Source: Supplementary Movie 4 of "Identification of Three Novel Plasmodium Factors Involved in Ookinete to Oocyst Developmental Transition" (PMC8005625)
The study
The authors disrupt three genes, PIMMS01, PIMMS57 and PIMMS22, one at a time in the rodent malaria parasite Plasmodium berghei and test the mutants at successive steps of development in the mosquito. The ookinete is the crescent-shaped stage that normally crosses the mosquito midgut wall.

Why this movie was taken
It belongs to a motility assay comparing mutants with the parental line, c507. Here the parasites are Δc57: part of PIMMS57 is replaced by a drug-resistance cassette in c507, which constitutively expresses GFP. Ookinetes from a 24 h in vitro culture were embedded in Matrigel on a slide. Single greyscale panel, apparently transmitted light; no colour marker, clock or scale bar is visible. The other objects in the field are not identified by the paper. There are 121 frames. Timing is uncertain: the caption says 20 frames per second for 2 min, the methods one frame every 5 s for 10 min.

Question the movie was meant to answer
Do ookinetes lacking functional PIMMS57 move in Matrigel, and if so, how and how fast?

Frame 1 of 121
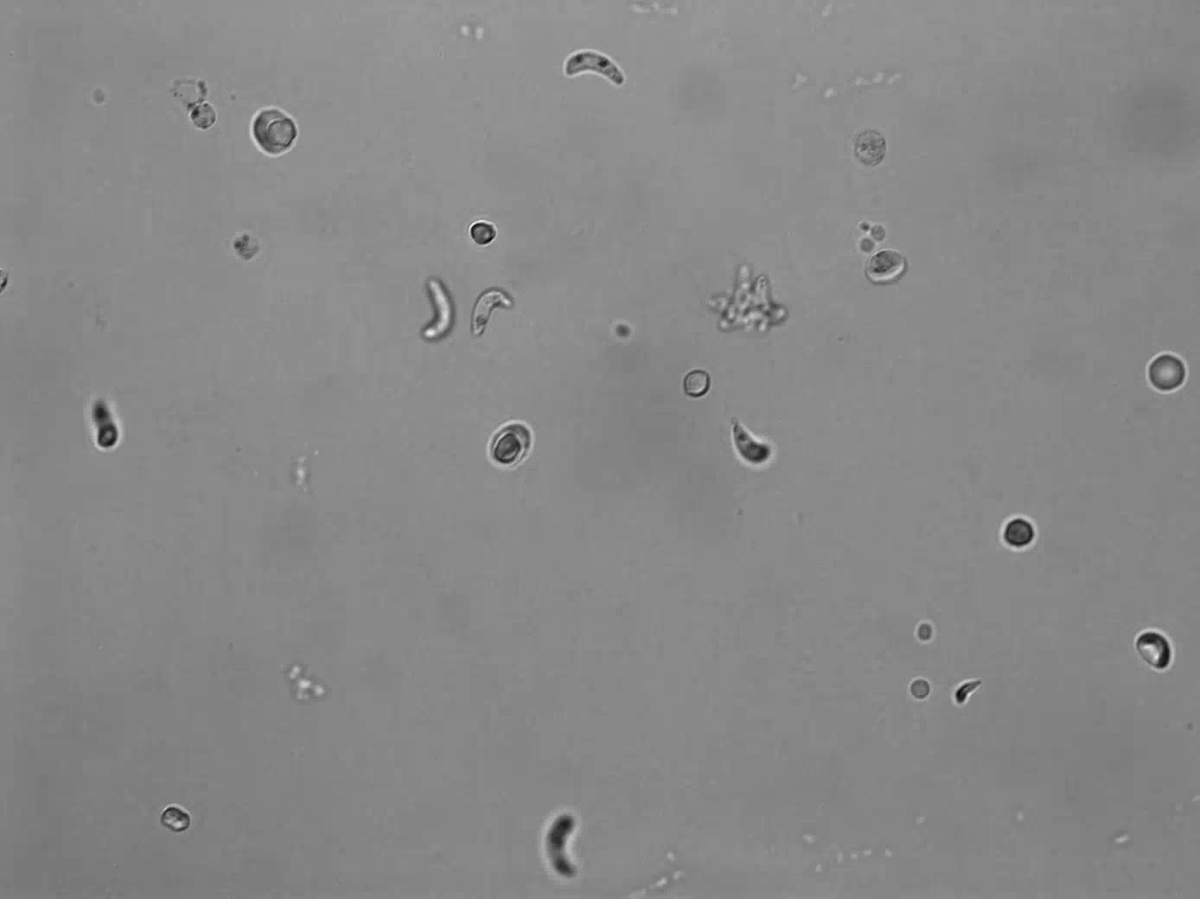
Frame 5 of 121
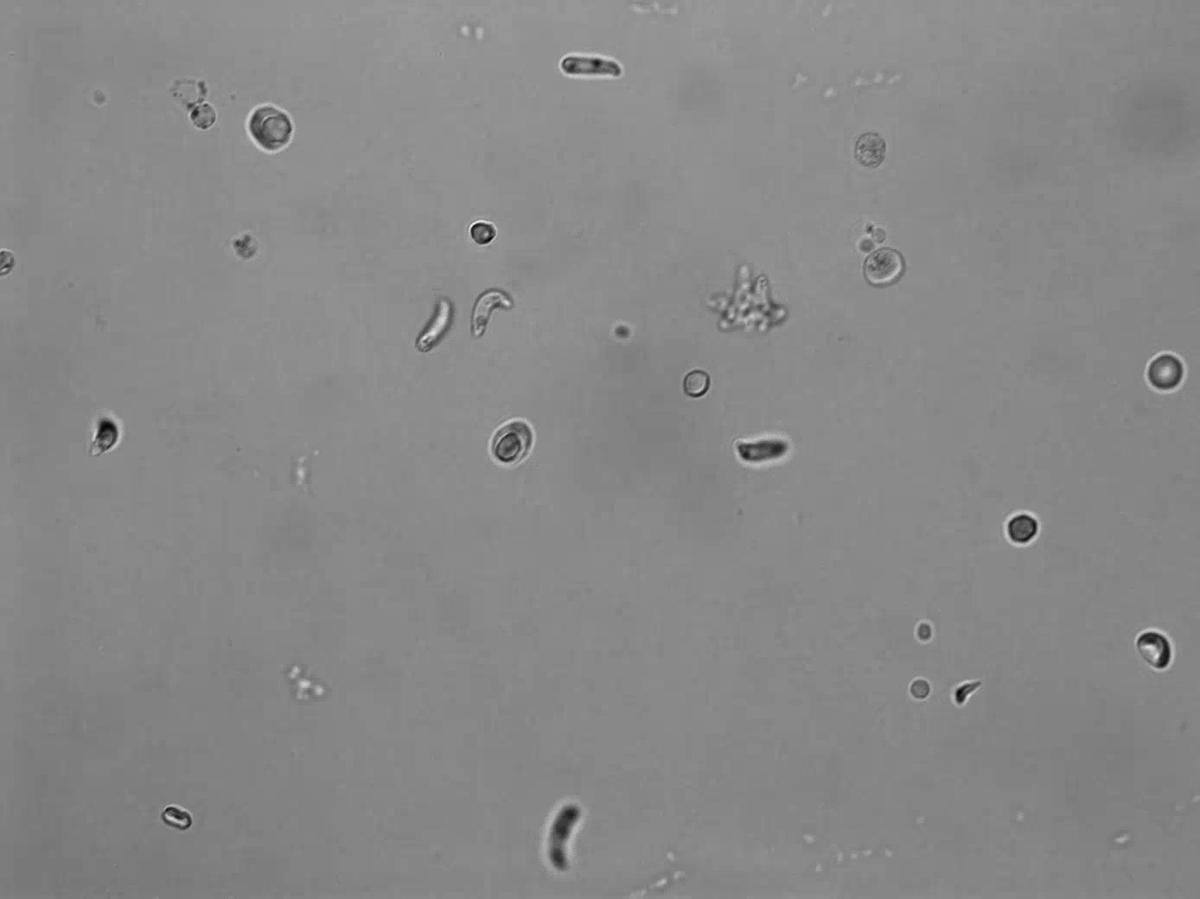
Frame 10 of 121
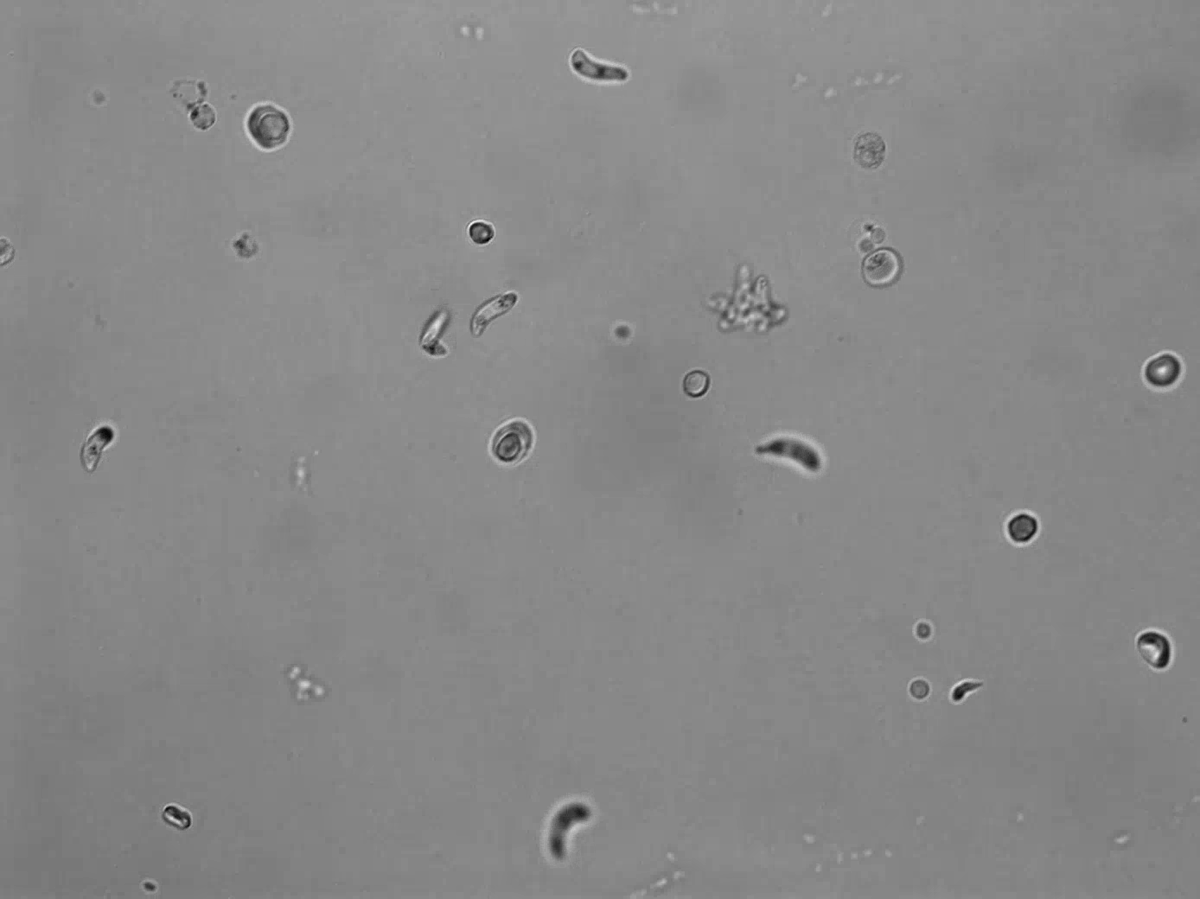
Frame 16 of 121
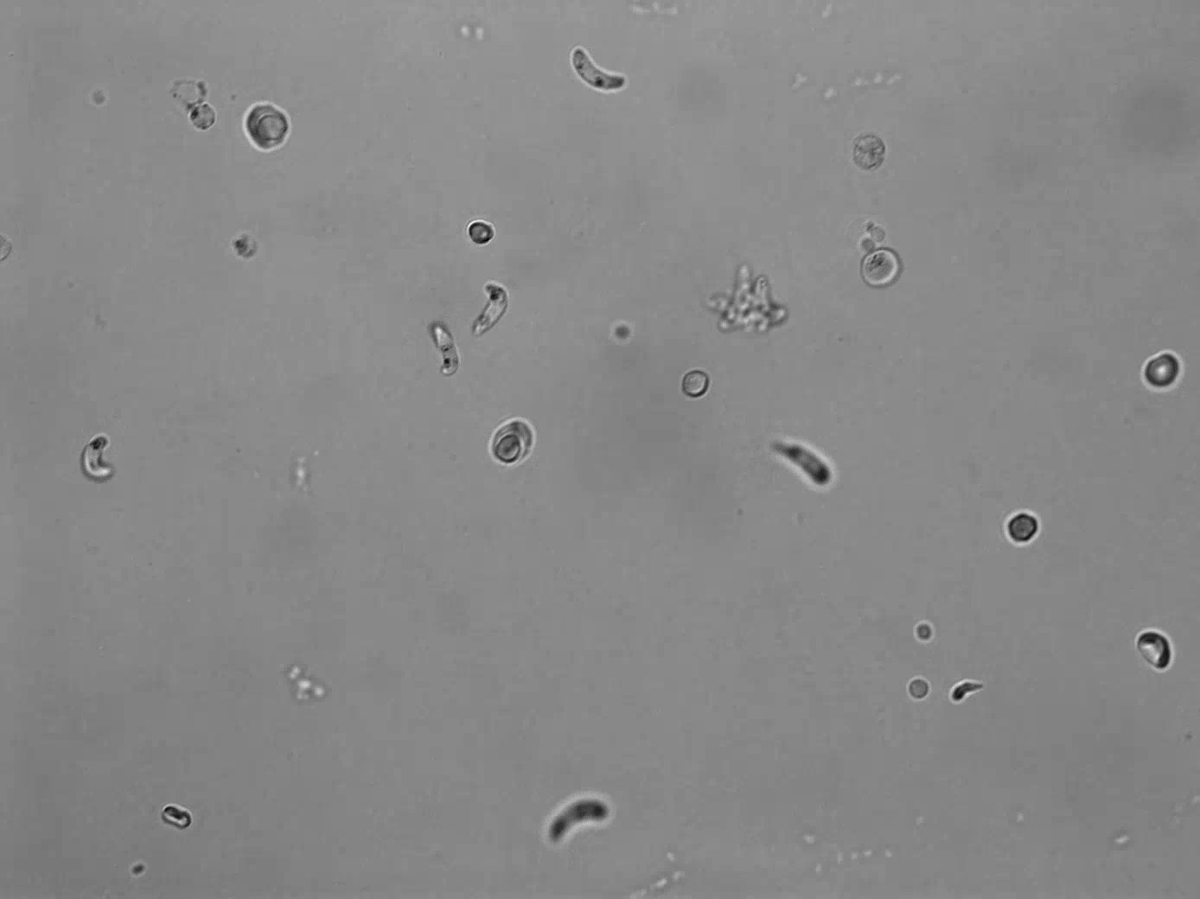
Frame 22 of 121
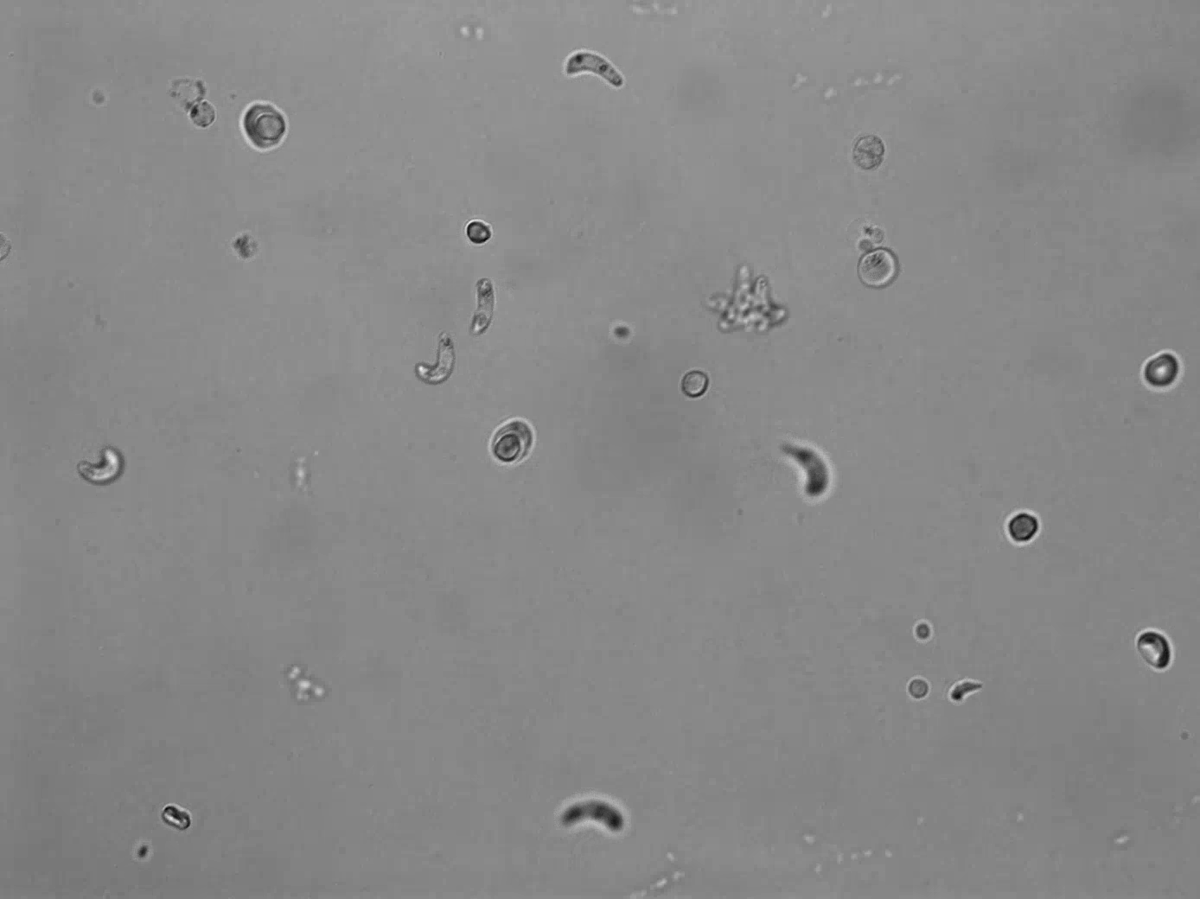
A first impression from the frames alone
Parasites spinning in place roll faster and more regularly than a travelling one. Frames: the uppermost cell's arch flips to the opposite curve near frames 6, 26, 48, 70, 93 and 111, roughly every 20-23 frames and then about 18. The right central cell's dark end-on tip recurs near frames 38-42, 56-59, 73, 89-90 and 107, roughly every 16-17 frames. Neither cell moves more than a small part of a body length. The travelling parasite right of centre reverses curvature near frames 43, 62 and 79, which is about 36 frames per full roll if each reversal is a half-turn, while advancing about one body length. Inference: in a body screwing through the gel, roll should rise with advance, but here the non-advancing cells roll about twice as fast. Their motor may slip circumferentially with little axial grip, while a gripping cell trades roll for thrust. Steady rolling beside bursty travel would also put the variability in traction rather than in motor output. Stationary rotation is a known gait, and only one travelling cell is timed here, so this is a hypothesis about torque and thrust, not a mutant phenotype.

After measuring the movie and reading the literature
Malaria ookinetes can spin without travelling
Two of 25 timed malaria ookinetes turn steadily about their long axis for the whole movie without going anywhere, and the suggestion that a parasite trades turning for forward movement is not supported once the other travelling parasites are timed.

Three tests the claim needs could not be run: depth tracking, changing gel grip or adhesin, and enough spinners to compare mutant with control. The test that could be run, roll rate against speed in more cells, did not support a trade-off.

Ookinetes are curved cells that bore through gel along a helix. The first reader saw two Δc57 ookinetes turning on the spot and proposed that they roll faster because they do not travel.

The spinning is real. The uppermost cell rolls once per 20.5±2.6 frames and ends 0.04 body length from its start. Its image resembles itself again after 21 and 43 frames; a static blood cell shows no such period. The right central cell takes 18.5±4.5 frames and turns one way. Drift is at most 2 pixels.

The twofold difference is not general. The chosen traveller is slow, 49 frames per roll. The left central parasite, not timed by the reader, goes furthest and rolls in 23.4 frames on average, at times in 13.5-19.7 while advancing 0.5-1.0 body length.

I timed 25 ookinetes in six movies of c507 and the three mutants. The spinners are 4th and 5th fastest; three travellers are faster. They are roughly a quarter quicker than the median of the other 23, which leans the reader's way (p about 0.05, post hoc). But roll rate does not fall with speed across cells (rho +0.25, p=0.22), and within cells rate and distance per turn are positively related in 8 of 10. Greater regularity of spinners is not established.

One c507 control cell changes state: it travels with rolls of 11.5-13 frames, stalls with its rear fixed at about frames 36-64 and rolls in 11-16, then travels with slower rolls of 17-20. It did not speed up on stalling, though it was slower afterwards. Spinning is therefore not confined to the mutant.

If frames are 5 s apart, as Methods say and the caption does not, spinners roll every 1.6-1.7 minutes. Kan et al. report a wild-type helical period of 1.6±0.4 minutes and credit stationary rotation to Vlachou 2004.

I conclude that 2 of 25 cells show a known gait at an ordinary roll rate. Why they fail to advance is untested: poor grip, a tethered end and contact with glass all fit. The source paper measures speed only; near-zero points in Figure 5F may include spinners (inference). What is left as new is small: the timing, and one cell that stalled and kept rolling.

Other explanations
1. Torque-thrust trade-off, losing advance speeds roll (about 15%). For: spinners 4th and 5th of 25; c507 cell slower on resuming travel. Against: no negative relation across 25 cells; 8 of 10 cells positive within cell; left central parasite; no speed-up when the c507 cell stalled.
2. Roll rate set by the motor and largely independent of advance (about 35%; a version of the best explanation). For: c507 cell before and during the stall (1 cell). Against: in the left central parasite slow roll and slow advance coincide (frames 75-104; half-turn rate against speed rho 0.72, p=0.03, inflated as above).
3. Spinners really advance in depth (about 8%). For: single plane. Against: the top cell stays in focus for repeated rolls.
4. Tether, obstacle or glass contact as the cause of no advance (about 25% as cause, compatible with the best explanation). For: c507 cell pivots with its rear fixed; one end of the right central cell hardly moves. No test available.
5. Rocking, focus flicker or drift (under 3%). Against: one-way sequence, drift of at most 2 px, no period in a static object.
6. PIMMS57 phenotype: not testable; whole-movie spinners seen only in 1 of 3 Δc57 movies, a spinning bout also in c507.

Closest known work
PMC4286792 (Kan et al. 2014; opened by keyword) is nearest: P. berghei ookinetes in Matrigel in 3D, 52 wild-type tracks, helical period 1.6±0.4 min, pitch 12.6±4.2 µm; it credits Vlachou et al. 2004 with three gaits including stationary rotation. Same: organism, gel, gait, similar period if frames are 5 s apart. Its cytochalasin D tracks have longer period with reduced pitch, and its in vivo tracks (4) have longer period (3.7 min) and smaller pitch (4.4 µm); both run opposite to a trade-off, though these are drug and tissue effects. Left as new: timing of roll in non-advancing cells, and one c507 cell that stalls and keeps rolling; neither was found in the passages read.
PMC8033522 (opened by keyword): sporozoite helical paths in gels; no ookinete roll rate found.
Not opened: PMC3402405 (IMC1h, ookinete motility behaviour) and PMC2742896 (cGMP module), seen only in search results. Vlachou 2004 was not in the search results, so it may already report roll rates.

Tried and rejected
Signed curvature without unwrapping the axis gave false flips in turning cells; axis unwrapped in a check. The first tracker lost out-of-focus cells in other movies (a check returned nothing), so a gap-tolerant tracker was used, crops were checked by eye, and non-ookinete or edge tracks were dropped. First crops of the right central and travelling cells were misplaced and redone. The bottom parasite was excluded because it leaves the field. 'Spinners are more regular' was tested: half-turn CV against speed rho 0.13, p=0.54, n=25; 0.45, p=0.07, n=17. The top cell has the lowest CV (0.20) but four travellers lie at 0.23-0.27, below the right central cell's 0.33. Not established.

